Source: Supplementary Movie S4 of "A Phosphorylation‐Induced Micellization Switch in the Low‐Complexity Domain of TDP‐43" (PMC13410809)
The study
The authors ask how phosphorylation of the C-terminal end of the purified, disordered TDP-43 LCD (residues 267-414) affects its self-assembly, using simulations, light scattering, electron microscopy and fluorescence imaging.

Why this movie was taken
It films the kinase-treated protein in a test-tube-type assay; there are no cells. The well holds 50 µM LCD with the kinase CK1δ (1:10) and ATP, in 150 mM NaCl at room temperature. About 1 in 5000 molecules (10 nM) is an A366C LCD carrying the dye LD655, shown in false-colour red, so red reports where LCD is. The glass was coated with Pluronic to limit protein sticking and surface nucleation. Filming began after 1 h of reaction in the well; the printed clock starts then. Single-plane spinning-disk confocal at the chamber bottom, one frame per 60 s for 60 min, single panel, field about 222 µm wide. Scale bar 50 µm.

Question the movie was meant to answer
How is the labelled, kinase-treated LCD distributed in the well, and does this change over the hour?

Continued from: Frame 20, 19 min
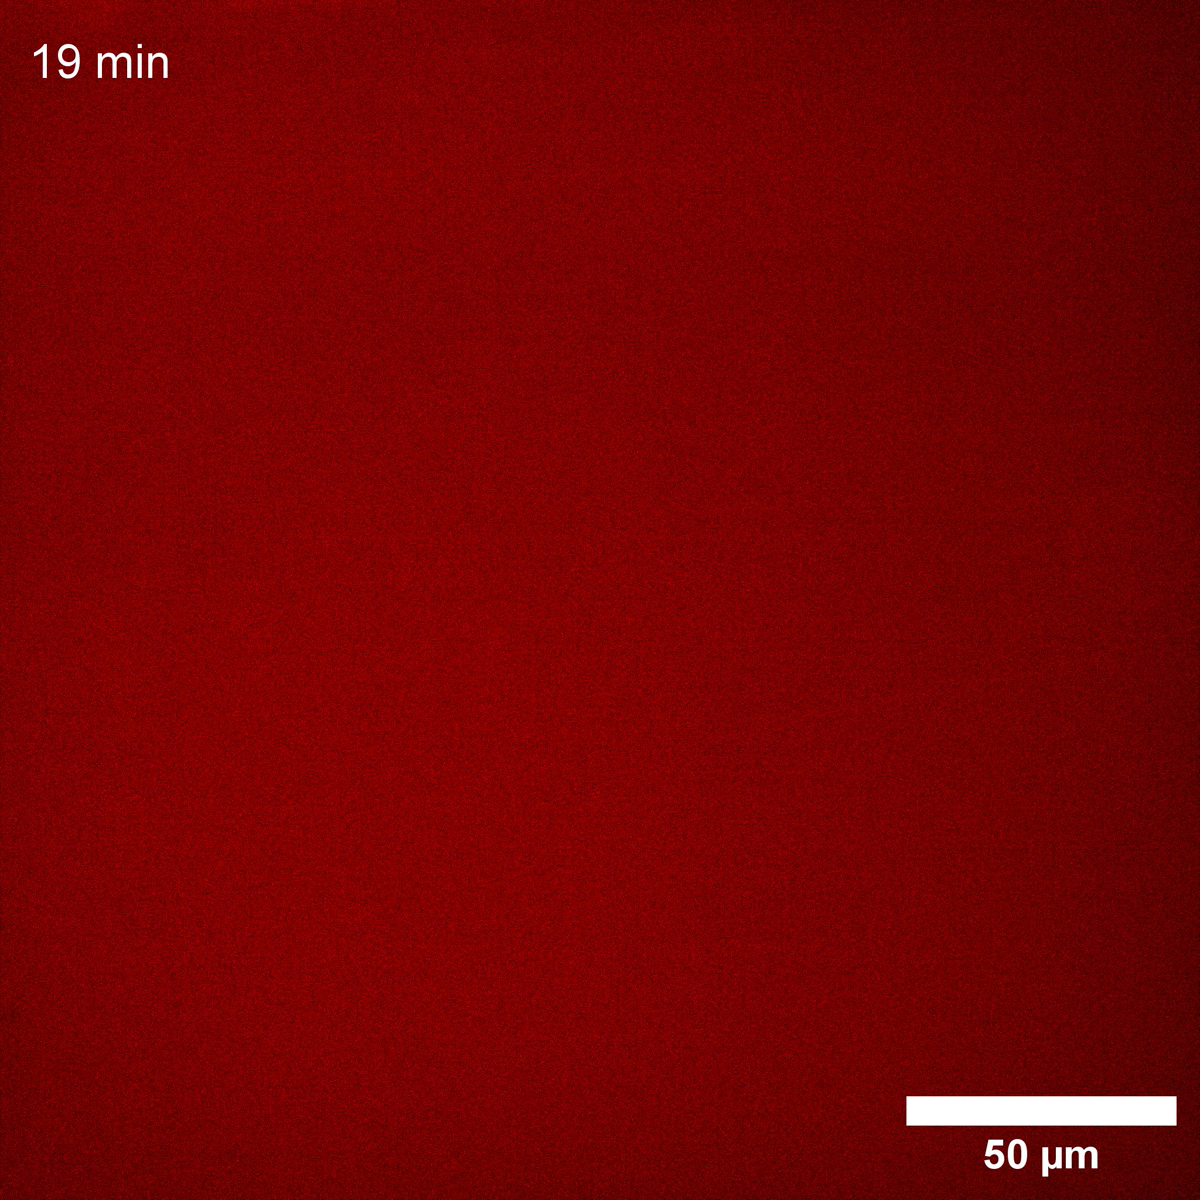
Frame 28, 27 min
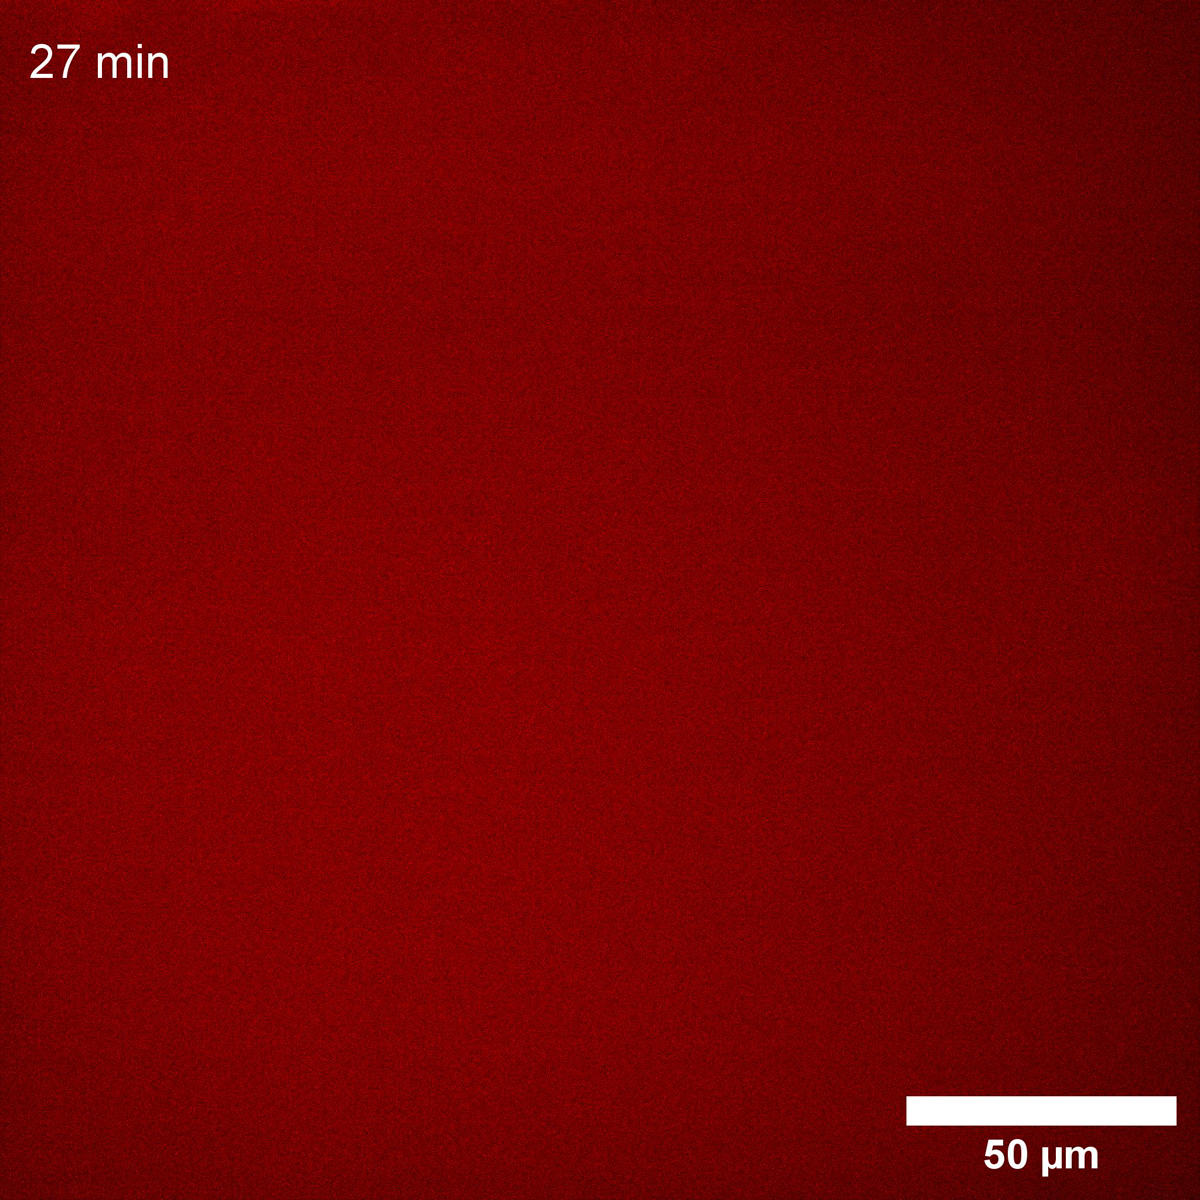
The TDP-43 LCD stays dissolved from 19 to 27 min, nearly 90 min into the kinase reaction, with no droplet or fibrous aggregate forming in the solution or on the glass. At 26 min a single sharp speck, about half a micrometre across and more than twice as bright as the solution around it, shows near the field edge and is gone by 27 min. It could be a small labelled cluster passing through the focal plane or a stray camera event; it does not stay or grow. The overall signal is nearly level, down about 0.4%.

This persistence is what a stable modification would produce. No phosphatase is listed in the mix, so phosphates already on the chains should stay there even if CK1δ slows or ATP runs low, whereas in a cell phosphatases could reverse them. ATP and bound kinase are other candidates. In other work ATP dissolves droplets of this domain only at a very large excess and promotes them at a smaller one (PMC8192790), and neither ATP nor CK1δ alone kept full-length TDP-43 in solution (PMC9016352). That favours the phosphates, but a well with ATP and no kinase would be needed to show it here.

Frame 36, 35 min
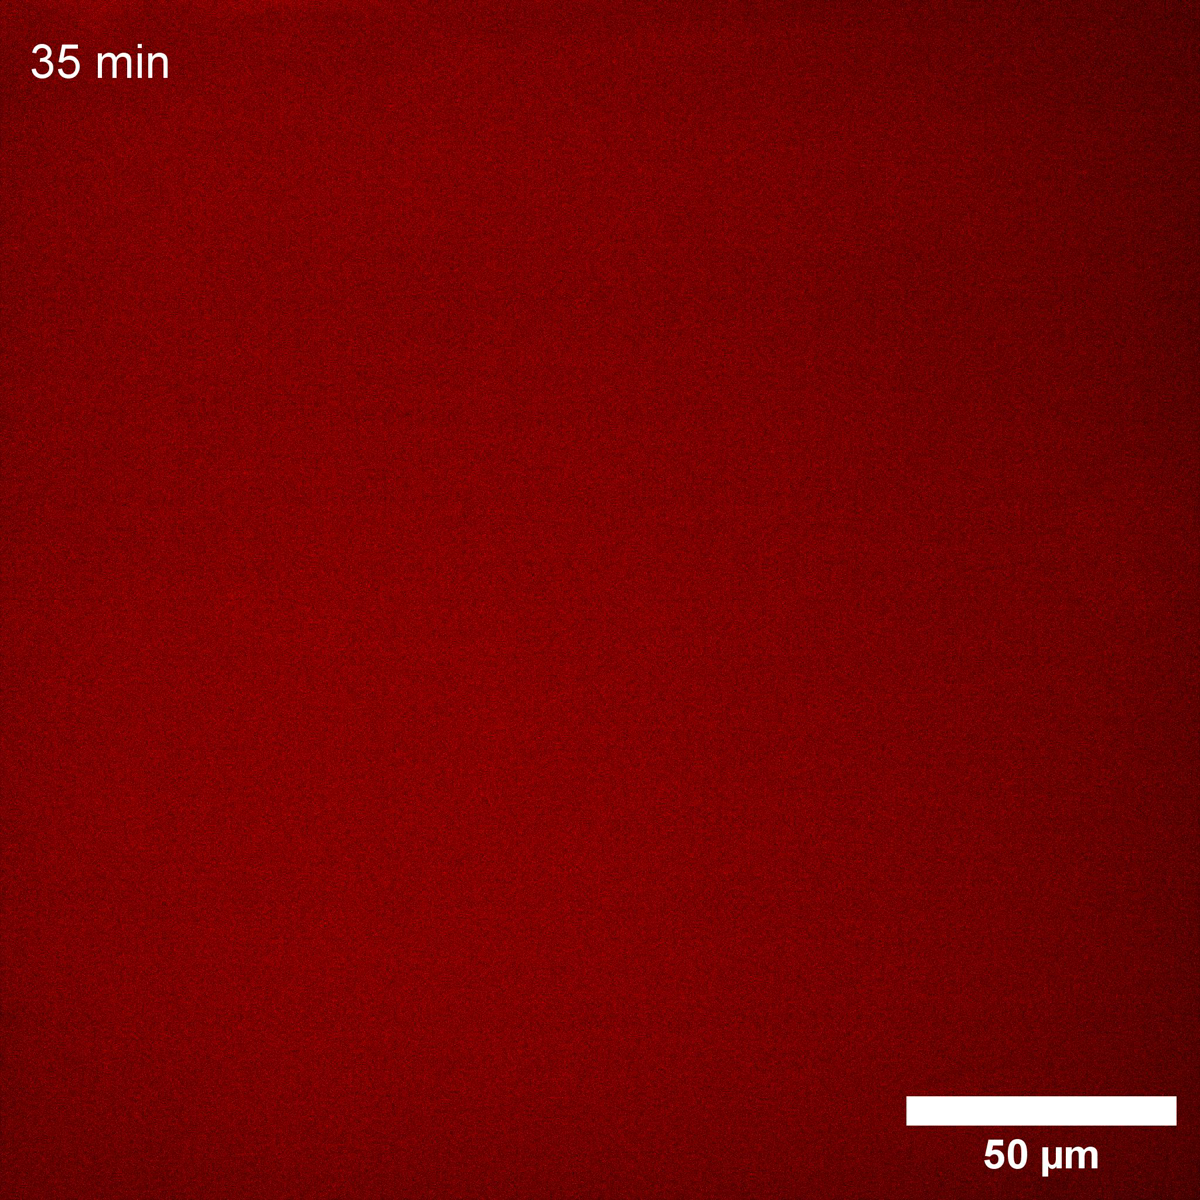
The TDP-43 LCD stays dissolved from 27 to 35 min, about 95 min into the kinase reaction, with no droplet or fibrous aggregate forming in the solution or on the glass. A second sharp, half-micrometre speck appears at 32 min, far from the one at 26 min, and is gone a minute later, so again nothing takes hold. The overall signal is now flat to within about 0.1%.

What remains open is whether this mixed state is truly stable or only slow to leave. If the modified chains lie below their saturation concentration, they should stay dissolved indefinitely. If they are still supersaturated, they could be waiting on a rare nucleation step, and the Pluronic coating removes one place where that step often begins. Liquid droplets usually nucleate within seconds to minutes when well supersaturated, so the long quiet argues mainly against that. Solid assembly is slower: in other work the unmodified LCD in a buffer without droplets took 3 to 4 h to reach particles averaging 0.2 µm (PMC8068378). Slow solid aggregation therefore remains much less tested.

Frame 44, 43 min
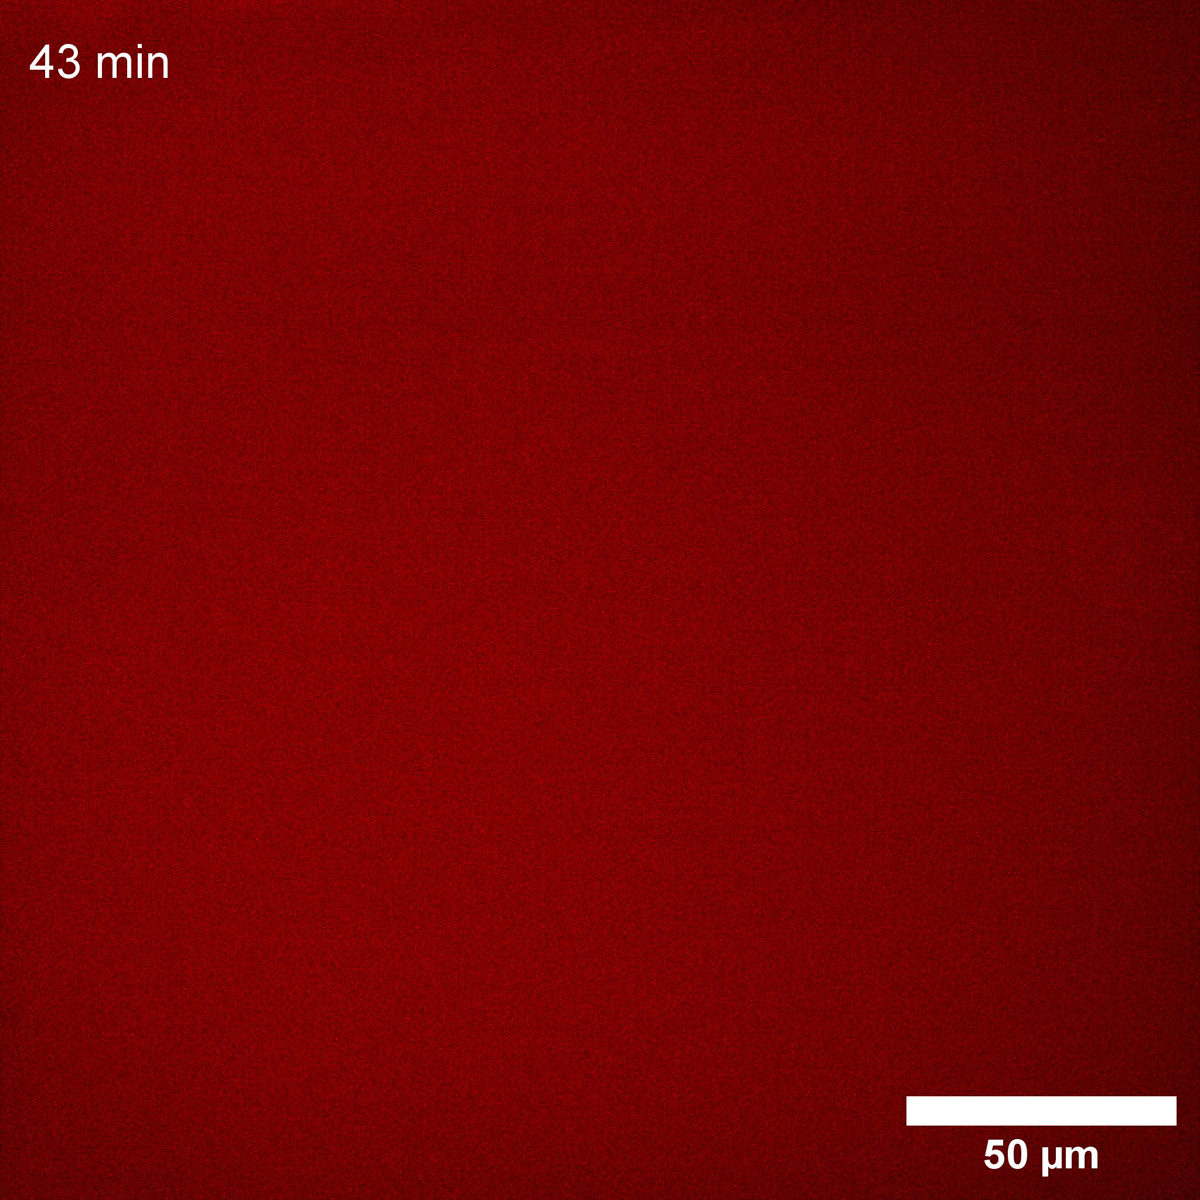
The TDP-43 LCD stays dissolved from 35 to 43 min, now more than 100 min into the kinase reaction, with no droplet or fibrous aggregate forming in the solution or on the glass. Two sharp specks about half a micrometre across, roughly 10 µm apart, appear together at 41 min and are both gone at 42 min. They may be small clusters drifting through focus or a camera event, but not the start of lasting assembly. The overall signal stays level to within about 0.2%.

The smooth background also speaks to whether the sparse dyed chains represent the rest. The dye and the A366C change could in principle keep labelled chains out of a dense phase, but droplets that excluded them should appear as new dark holes in the signal if they were micrometres wide. None do; the few faint dark marks have kept the same places since the start and are probably dust in the optics. Nor does the signal at the chamber bottom climb, as it might if LCD were steadily building a thick film on the glass. A thin adsorbed layer could still go unnoticed, and so could submicrometre clusters.

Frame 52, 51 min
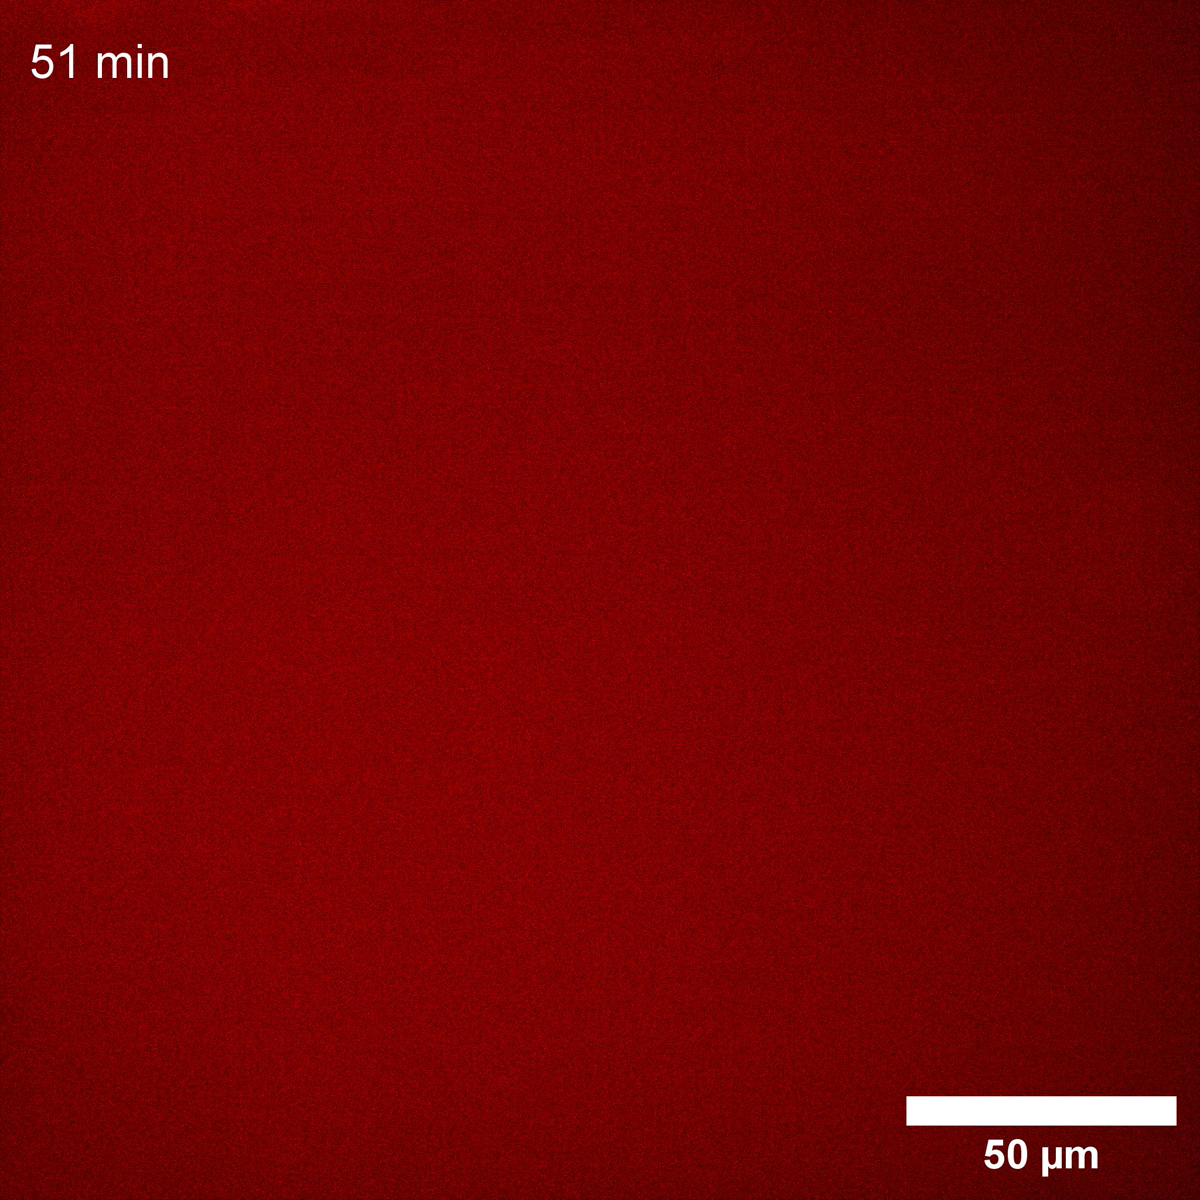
The TDP-43 LCD stays dissolved from 43 to 51 min, about 110 min into the kinase reaction, with no droplet, clump or fibrous aggregate forming in the solution or on the glass. The labelled protein remains smooth, and its signal changes by no more than about 0.3%.

The salt limits how phosphates could be keeping the chains apart. In 150 mM NaCl, charge is screened over roughly a nanometre, so long-range repulsion between chains should be weak, and in other work such salt favours condensation of the unmodified LCD. Negative charge at the C-terminal end could even attract the positive N-terminal part of another chain, an effect that salt also weakens; simulations of two- and four-aspartate mimics find a net electrostatic attraction of this sort without salt (PMC10996529). If phosphorylation is responsible here, it probably acts at close range through water. In simulations of a heavily substituted LCD, the phosphate-mimicking residues touch protein less and water more than the serines they replace (PMC9016352). The movie shows persistent solubility, but not which of these effects produces it.

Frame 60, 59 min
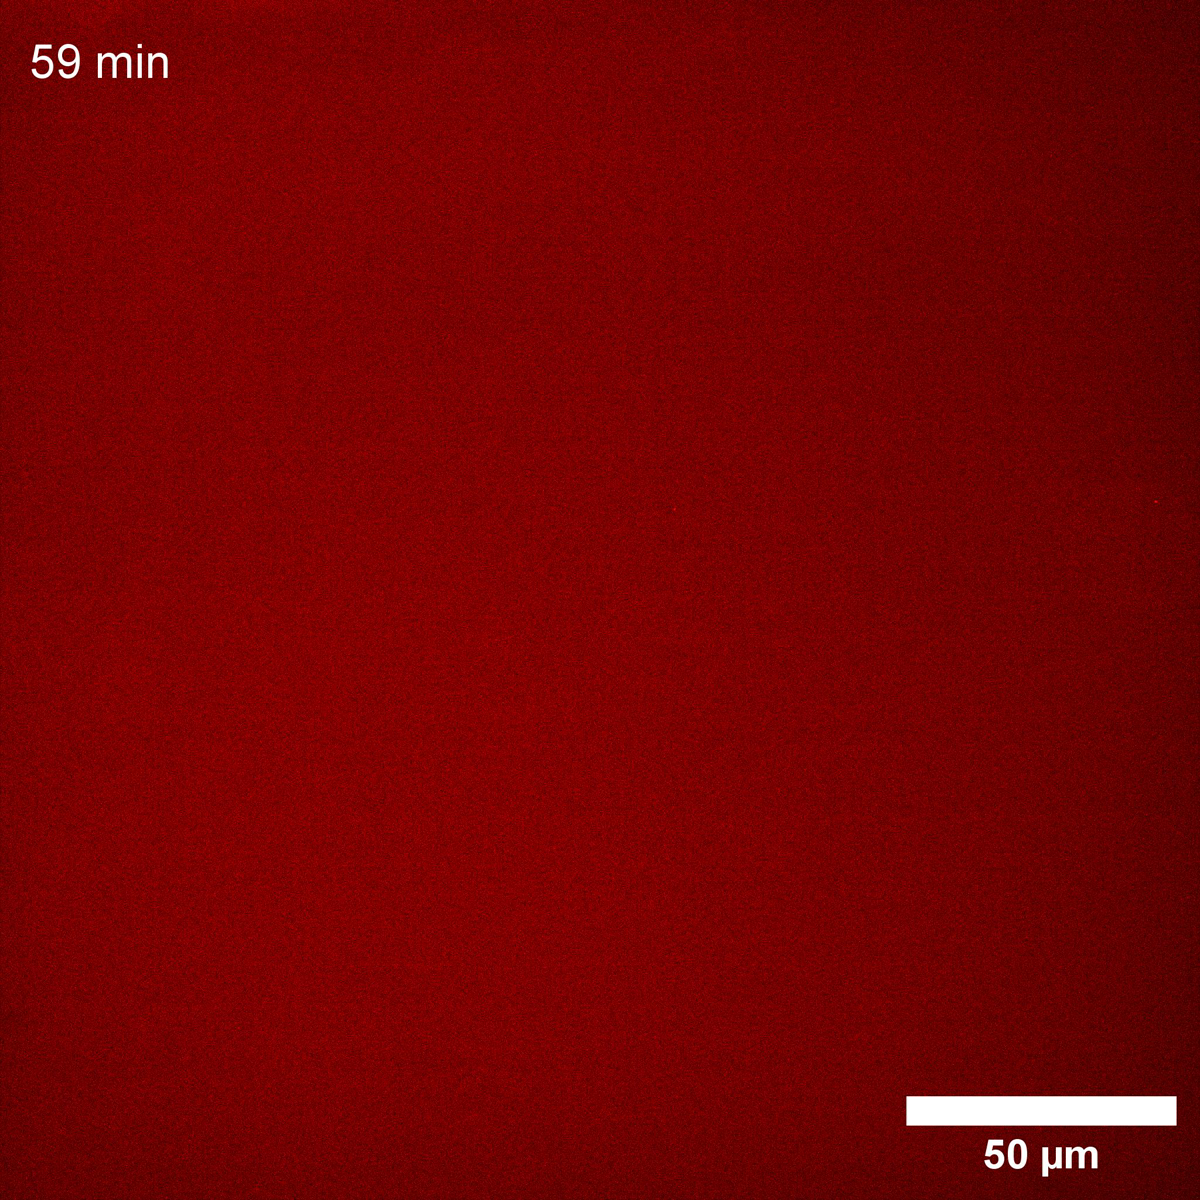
The TDP-43 LCD stays dissolved from 51 to 59 min, nearly two hours into the kinase reaction, with no droplet or fibrous aggregate established in solution or on the glass. Two sharp specks, each about half a micrometre across, show at 59 min and stand clearly above the noise. They resemble those at 26, 32 and 41 min: small clusters crossing the focal plane or camera events are both possible, and with no sign of either a minute earlier they do not count as assembly. A fainter, wider spot at 55 min is also confined to one frame. The overall signal stays level.

Kinase-treated LCD is therefore still evenly distributed at this resolution. In patients, phosphorylated C-terminal TDP-43 marks the inclusions of ALS and frontotemporal dementia, which could suggest that phosphorylation drives aggregation. A persistently soluble LCD fits better with phosphates opposing condensation, as CK1δ treatment does for full-length TDP-43 in other work (PMC9016352), and perhaps being added to inclusions later. That last step remains a guess: the isolated domain lacks RNA and the rest of TDP-43, and this well has no unphosphorylated comparison.

